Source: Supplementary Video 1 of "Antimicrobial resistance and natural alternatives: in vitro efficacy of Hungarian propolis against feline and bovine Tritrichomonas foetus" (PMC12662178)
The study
The authors grow the protozoan parasite Tritrichomonas foetus, from cats and from cattle, in CPLM broth with horse serum and antibiotics at 37 °C. They expose cultures to dilutions of a propolis tincture or to nitroimidazole drugs and count trophozoites by microscope after 24 and 48 h.

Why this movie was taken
It illustrates the living trophozoites that the authors had to recognise by eye for counting. It is live phase-contrast microscopy at 400×, single panel, with no fluorescent marker or stain mentioned. The ruled lines in the view look like a counting-chamber grid; the paper says counts were made in a Bürker chamber, but the caption does not name the chamber. The caption mentions no treatment and does not say whether the strain is feline or bovine. Frame interval, total duration and scale are not given, and no clock or scale bar is visible in the frames shown.

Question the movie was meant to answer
What do live trophozoites look like under these conditions, and how, if at all, do they behave over time?

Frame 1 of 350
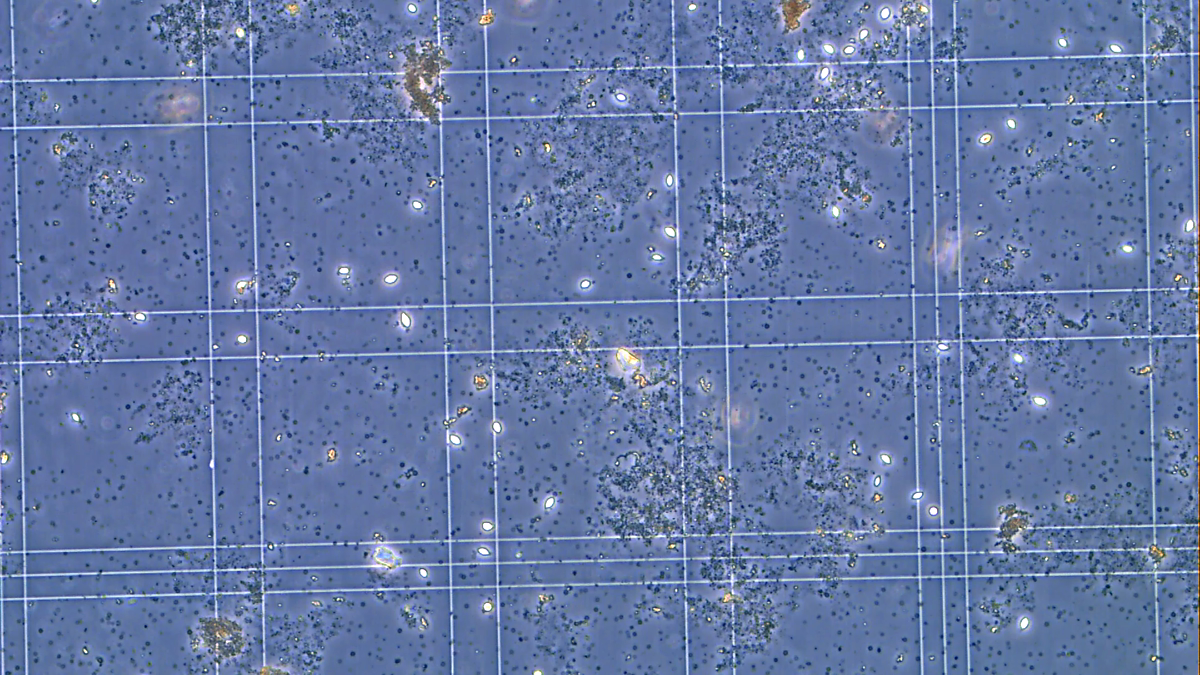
The subject is a population of *Tritrichomonas foetus* trophozoites, single-celled parasites of the bovine reproductive tract and the feline large intestine. Each is known to swim with three anterior flagella, while a fourth runs backward along an undulating membrane. A microtubule rod, the axostyle, stiffens the body, and hydrogenosomes, which replace mitochondria, ferment nutrients to make ATP and hydrogen. These organelles also reduce nitroimidazoles to their toxic form, so they matter to the wider drug study, although no treatment is stated here.

The likely trophozoites are the bright, haloed spindle and oval bodies, mostly single with a few loose groups. If the grid is a Bürker chamber, with paired lines 50 µm apart, they are roughly 15 µm long, which fits the species. Their strong phase contrast and smooth outlines suggest dense, intact cells, but brightness alone does not prove viability, and flagella are not resolved. Some pointed ends may reflect a protruding axostyle. The much smaller dark granules and irregular clumps are probably precipitate from the liver-and-serum broth or cell debris, though bacteria cannot be excluded.

A still frame cannot reveal swimming. The following frames can test whether these bodies propel themselves independently, as living trophozoites should, or merely drift with the fluid.

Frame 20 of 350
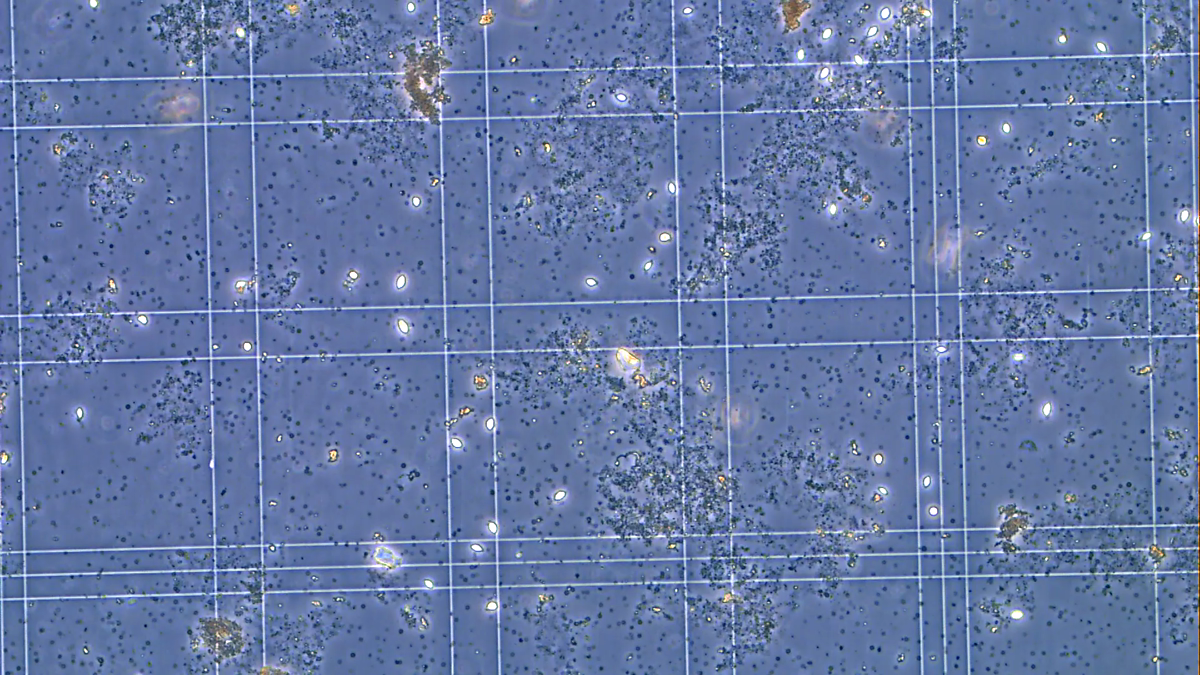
Many of the trophozoites are now swimming on their own, so most of these bodies are living cells rather than drifting particles. Neighbours travel in different directions: the fastest cell, near the right edge, advances steadily by about one and a half body lengths, a few others cover about one, and most move less. The clumps around them stay put, while loose granules between the clumps creep along together by only about a tenth of a body length. A weak current is therefore present, but it is too slow to explain the cells' travel and would not send neighbours different ways. Thermal jostling is also unlikely, because it would shift the smaller granules more.

Several cells also turn as they go: one below the right-hand debris patch swings its long axis from nearly horizontal to upright, and another shortens to a rounder outline, probably by tipping end-on. Such turning fits the rolling, wobbling swimming known in this genus, driven by flagella and the undulating membrane, which are unresolved here. A few cells barely move. One of these, lying among granules in the right half, rocks between flat and oblique without advancing, so it is probably alive but held; lack of travel alone does not show that a cell is dead.

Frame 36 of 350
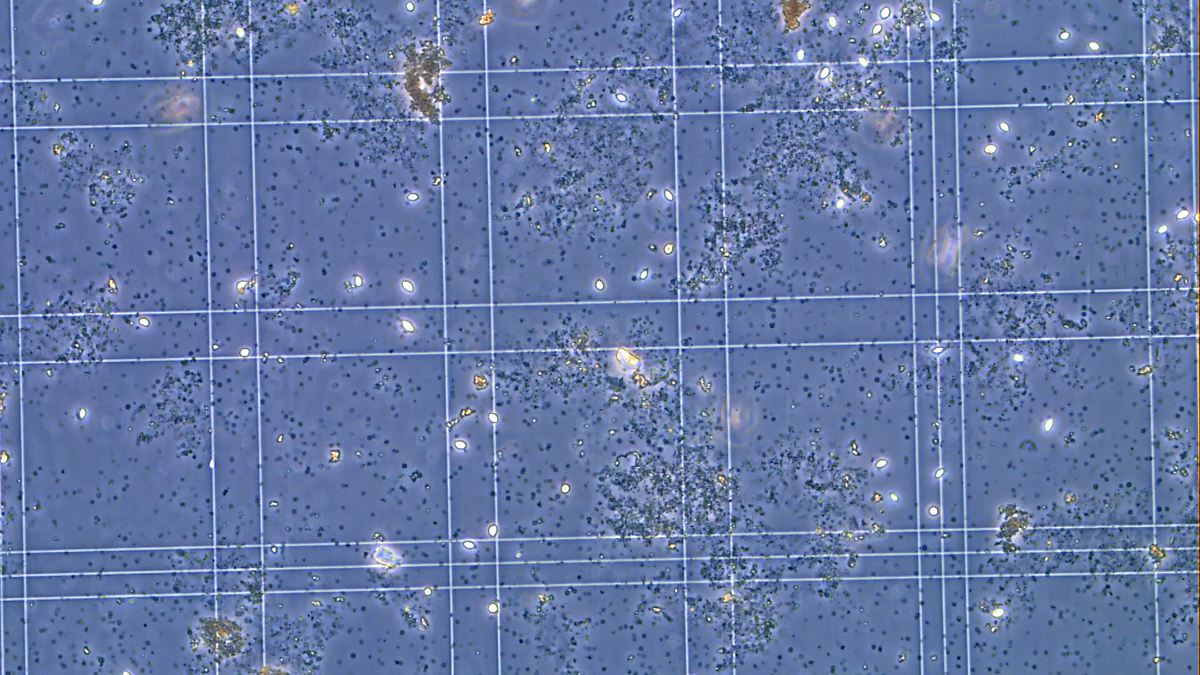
The trophozoites keep swimming, and they roll as they go: their apparent changes of shape reverse quickly, so they come from body orientation rather than remodelling. In the right half of the field, one cell goes from oval to a small circle and back to oval while barely advancing. A second, near the upper right, starts round and opens into a spindle as it moves off. A third repeatedly swings its long axis while creeping sideways. This strengthens the earlier tipping explanation. *T. foetus* is known to round up into pseudocysts under stress by internalising its flagella, but that would not be expected to reverse this fast.

Progress remains modest: the faster cells cover about one body length, in different directions, past fixed clumps and loose granules that barely creep. Probably much of the flagellar beating is spent turning the body, though the flagella are unresolved. A few cells stay in place, including one that remains round near the lower right; it may be end-on, attached or a pseudocyst.

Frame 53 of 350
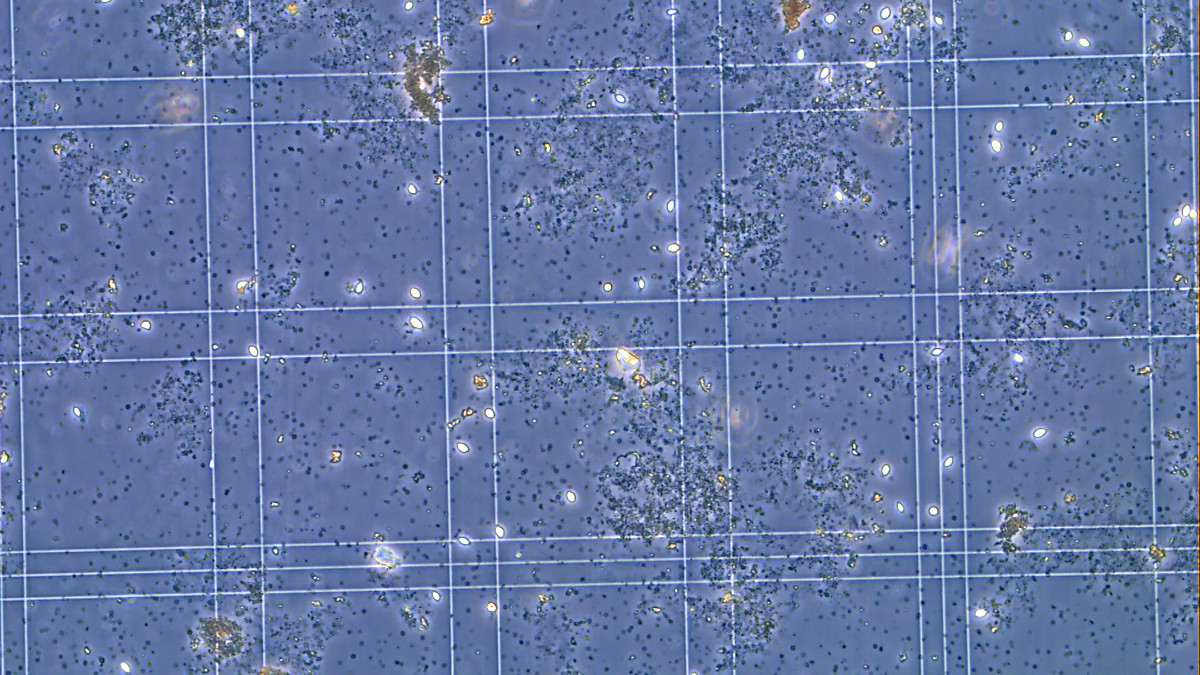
The trophozoites keep swimming slowly and tumbling, and the round phase again proves temporary. Near the centre, one cell goes from a small circle to a spindle and then stays elongated as it creeps forward. Just below and to its left, another shortens to a circle with a dark centre, then becomes a tilted spindle. These out-of-step changes fit rigid bodies turning end-on, each driven by its own, unresolved flagella.

Most cells advance about half a body length in mixed directions past fixed clumps; the fastest, at the lower right and the right edge, cover about one. Several pairs, including two at the upper right, draw closer together. This is approach rather than separation after division, and chance encounters could explain it; nothing here shows attraction or adhesion.

The round cell at the lower right still has not shifted or opened out. Its persistence makes a brief end-on turn less likely and favours an attached cell or a pseudocyst, without proving either.

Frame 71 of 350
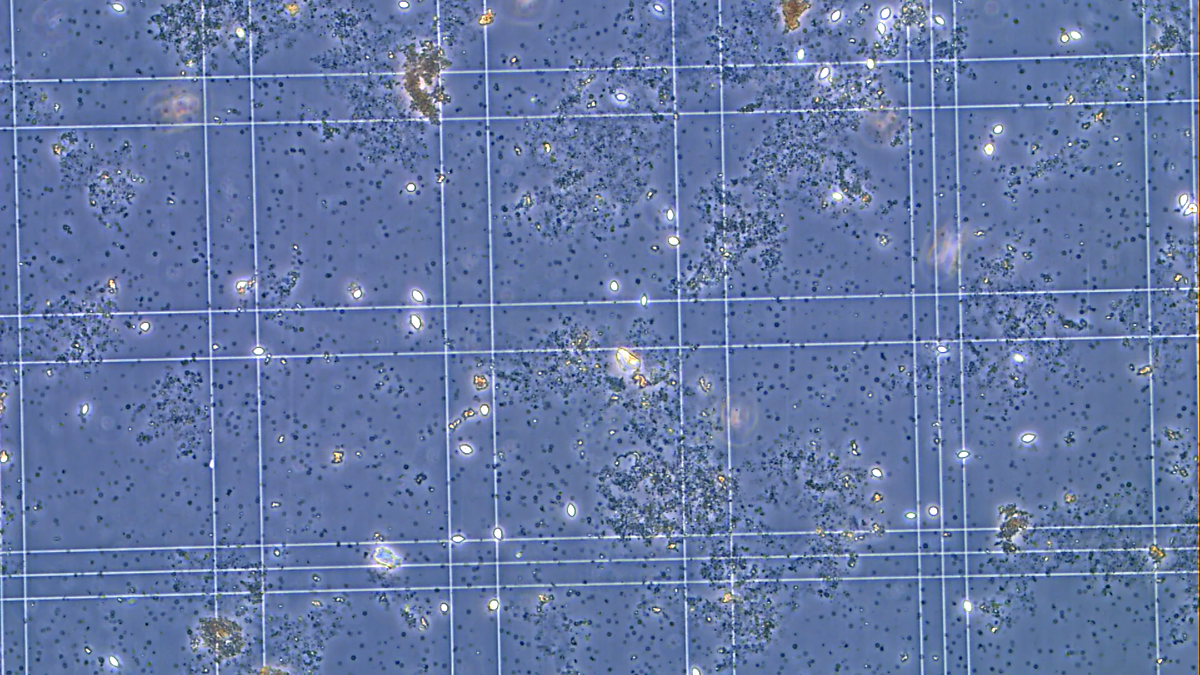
The trophozoites keep swimming and turning independently, and one pair now shows that a close approach need not lead to attachment. At the upper right, two neighbours almost touch early in the interval. The lower one then swings from an oblique to a nearly upright posture and edges away, which favours the chance encounter suggested earlier. Other cells stay crowded at the right edge, where they shift around one another; whether they adhere cannot be told.

In the right half, one spindle steepens its tilt, then flattens again while creeping most of a body length to the left. A smaller neighbour swings from steep to horizontal as it advances about as far the other way. Trichomonads are known to alternate near-straight swimming with abrupt reorientations (PMC8630684), and uneven thrust from the unresolved flagella probably causes such changes of heading here.

Near the lower right, the persistent round cell stays put while a spindle swims toward it past fixed clumps. Still attached, resting or a pseudocyst, it shows no visible response.

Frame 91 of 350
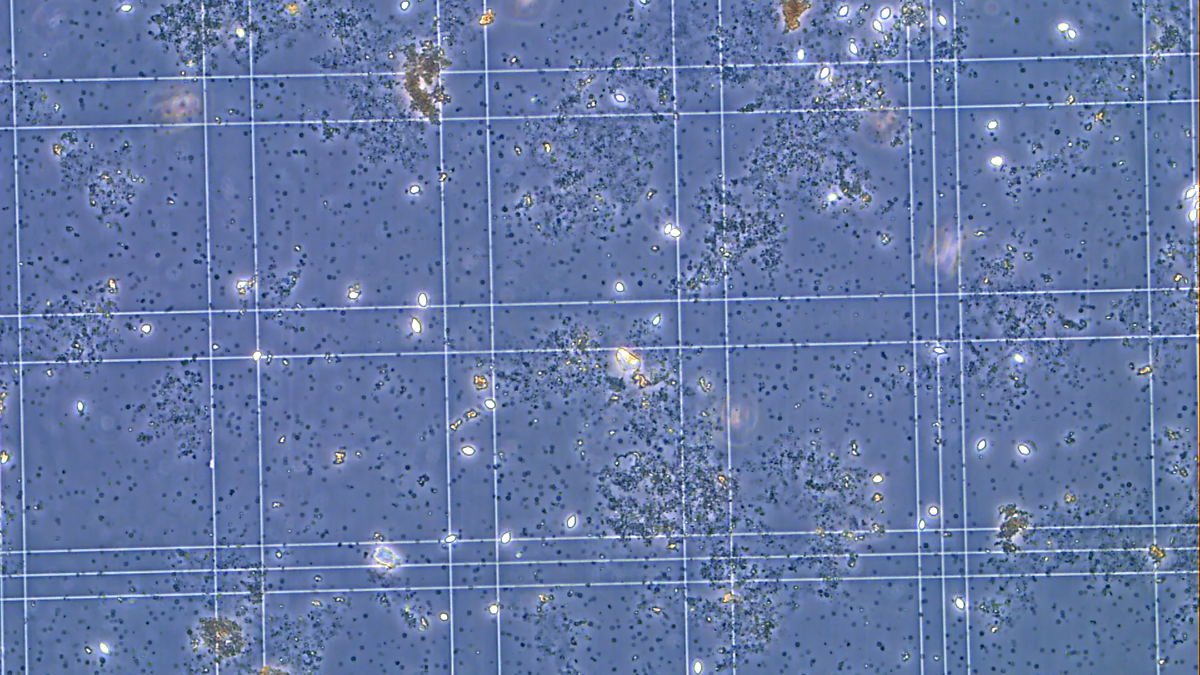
Two swimming trophozoites near the centre come together from opposite sides. The upper spindle swims down and the lower one swims up, closing almost two body lengths between them, and by the end their outlines touch. Movement toward each other cannot come from a shared current, so both are propelling themselves. Because they began apart, the resulting doublet is not a dividing cell, although a still image could suggest one. A chance collision, brief adhesion or overlap at different depths could all explain it, and only later separation or joint movement would tell. The near-miss pair at the upper right instead spreads by about another body length, so proximity alone does not commit these cells to staying together.

Elsewhere the trophozoites keep rolling. One at the lower centre goes from spindle to small circle and back within a few frames, while another just below the doublet advances more than a body length and swings oblique. At the lower right, the spindle has almost reached the persistent round cell, which still neither shifts nor opens out, so attachment, rest or a pseudocyst remain possible.

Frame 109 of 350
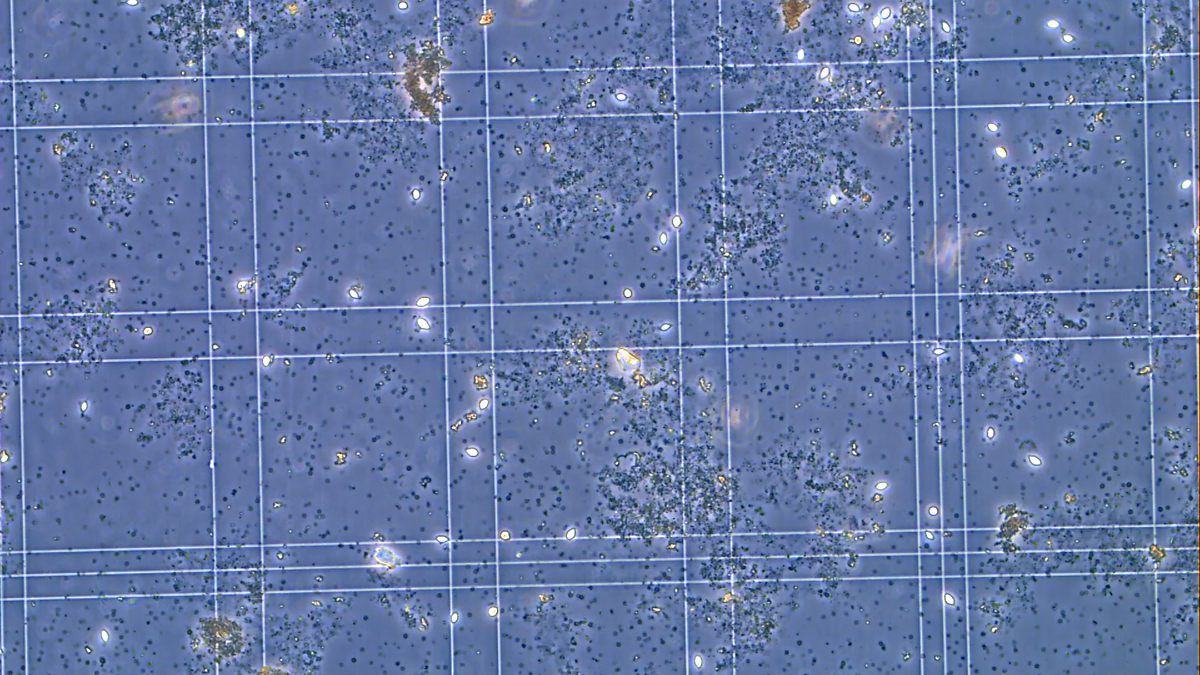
The central trophozoite doublet comes apart, so the contact was temporary. The touching cells slide past each other and now lie as two distinct spindles with a narrow gap. Chance contact or overlap at different depths explains this more simply than lasting adhesion, and because these cells were seen approaching, their parting is not the end of division.

Other close groups loosen too. At the upper right, one touching pair opens a gap, while at the right edge the crowded cells disperse: one swims inward and the others slip toward or past the edge of view. That argues against firm clumping, which some trichomonads show. In contrast, two cells just below the upper-right pair draw closer, and two spindles in the right half move most of a body length or more in opposite directions. A shared current cannot do that. The current that does exist is weak: loose granules creep together by about a tenth of a body length, and one spindle left of centre, which hardly turns, drifts with the debris beside it and may not be swimming at all.

At the lower right, the approaching spindle passes beneath the persistent round cell without joining it. The round cell stays put, still consistent with attachment, rest or a pseudocyst.

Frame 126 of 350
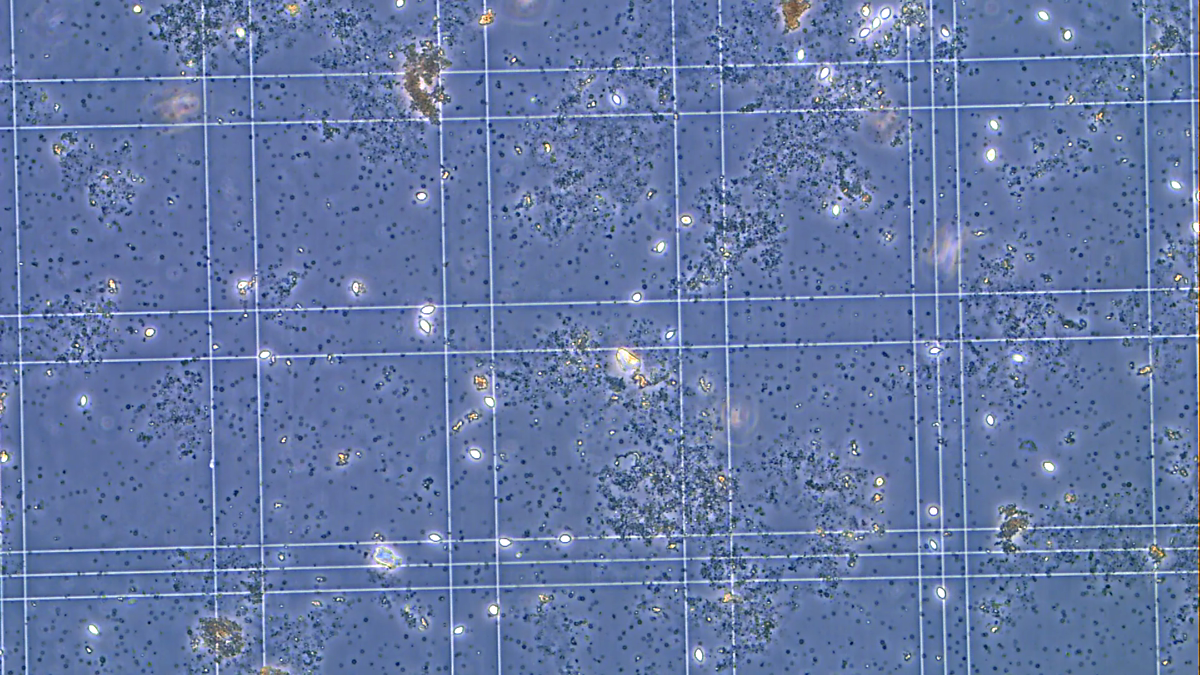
The trophozoites keep making and breaking contact as they swim. The former central doublet spreads to about two body lengths, its members heading opposite ways, which supports a passing encounter rather than adhesion. The upper-right pair also parts further, while two cells left of centre close their gap until their outlines touch. These pairings look like chance meetings; since the new one formed by approach, it is not a dividing cell.

Steering remains uneven. In the right half, one spindle swings from oblique to steep, then nearly flat, while advancing about a body length; its neighbour rocks and moves a little less, in a different direction. This rocking fits bursts of unequal thrust from unresolved flagella, with body rolling adding to the apparent shape changes.

At the lower right, the passing spindle moves away from the persistent round cell, which neither shifts nor opens out, so the encounter has no visible effect on it.

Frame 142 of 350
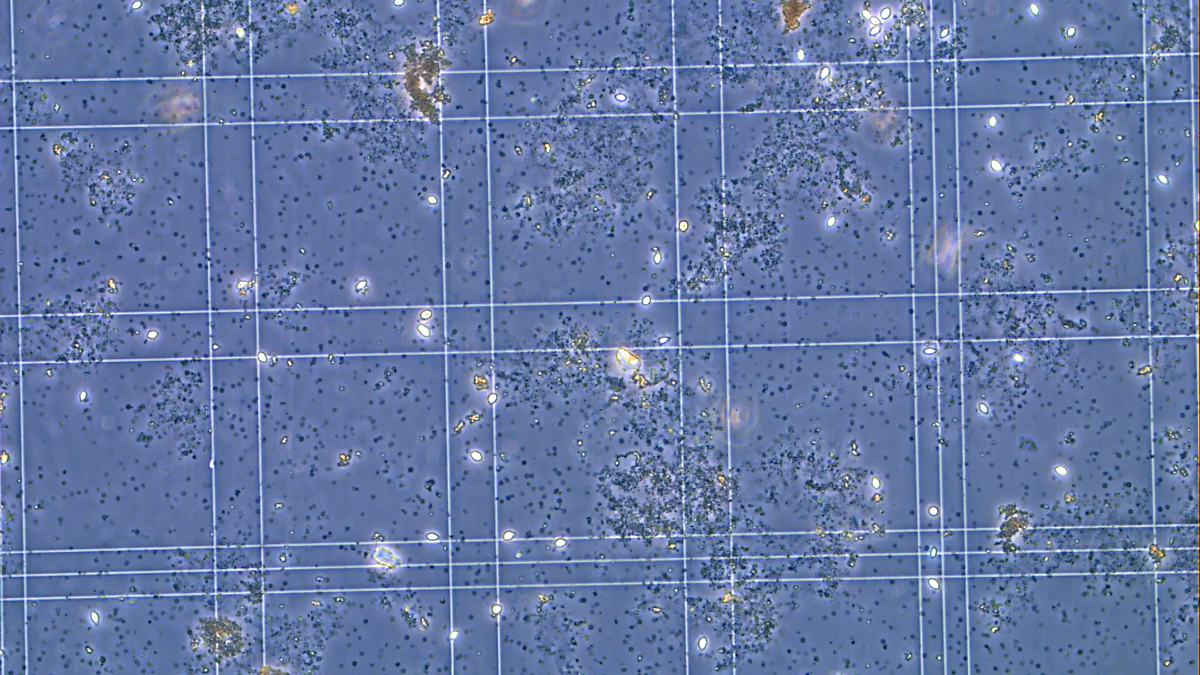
The trophozoites continue to swim and tumble, and one shows the whole turn from end-on to side-on. At the lower right, above and to the left of the persistent round cell, a small circle with a dark centre holds its shape for the first half of the interval, then opens into a steep spindle almost without advancing. This probably reflects a rigid body tipping over under flagellar thrust. The persistent round cell does neither, so rest, attachment or a pseudocyst still fits it better than a brief end-on turn.

Contacts do not all last equally long. The touching pair left of centre stays together and shifts slightly in the same direction. That could be brief adhesion, slow sliding or overlap, so the chance-meeting explanation is less secure for this pair. Further left, one cell carries a small cluster of granules, which swings from beside it to beneath it as the cell turns, so the cluster is probably stuck to its surface. At the top right, a loose group draws into a tighter cluster, while the two spindles to its right part further. Mixed headings past fixed clumps still indicate self-propulsion.

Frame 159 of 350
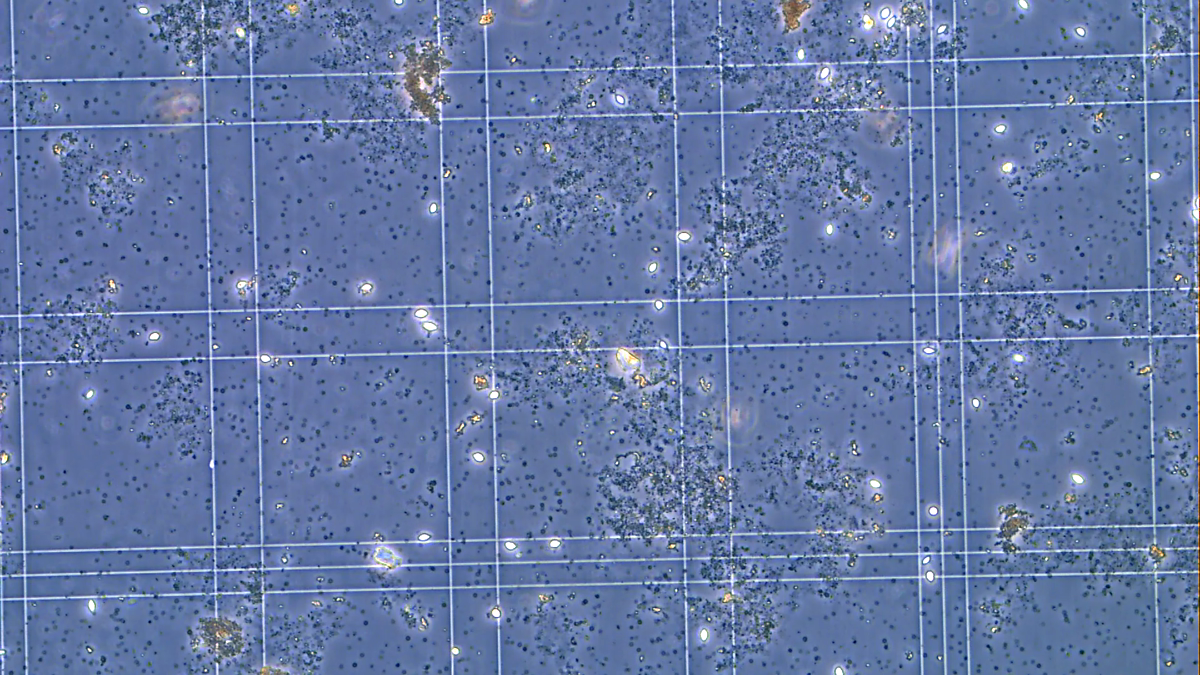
The trophozoites continue swimming with frequent changes of heading, while a few neighbours keep their places. In the right half, one spindle advances just over a body length, tilting first one way and then back. Another swings from oblique to nearly flat, then upright, while creeping about half a length. Between and above them, two cells beside the grid lines and granules do not advance. The one by the grid lines also holds its posture, but the one among the granules rocks between flat and oblique more than once. That cell is probably alive and beating its unresolved flagella while held in place; the other may be attached, resting or damaged. Such different behaviour in the same fluid supports self-propulsion.

The touching pair left of centre remains together, but its shared axis turns from nearly upright to oblique. The longer contact makes brief adhesion more plausible, although slow sliding or overlap would look similar.

At the lower right, two spindles below the persistent round cell nearly close their gap. That cell again neither shifts nor opens out, keeping attachment, rest or a pseudocyst possible.

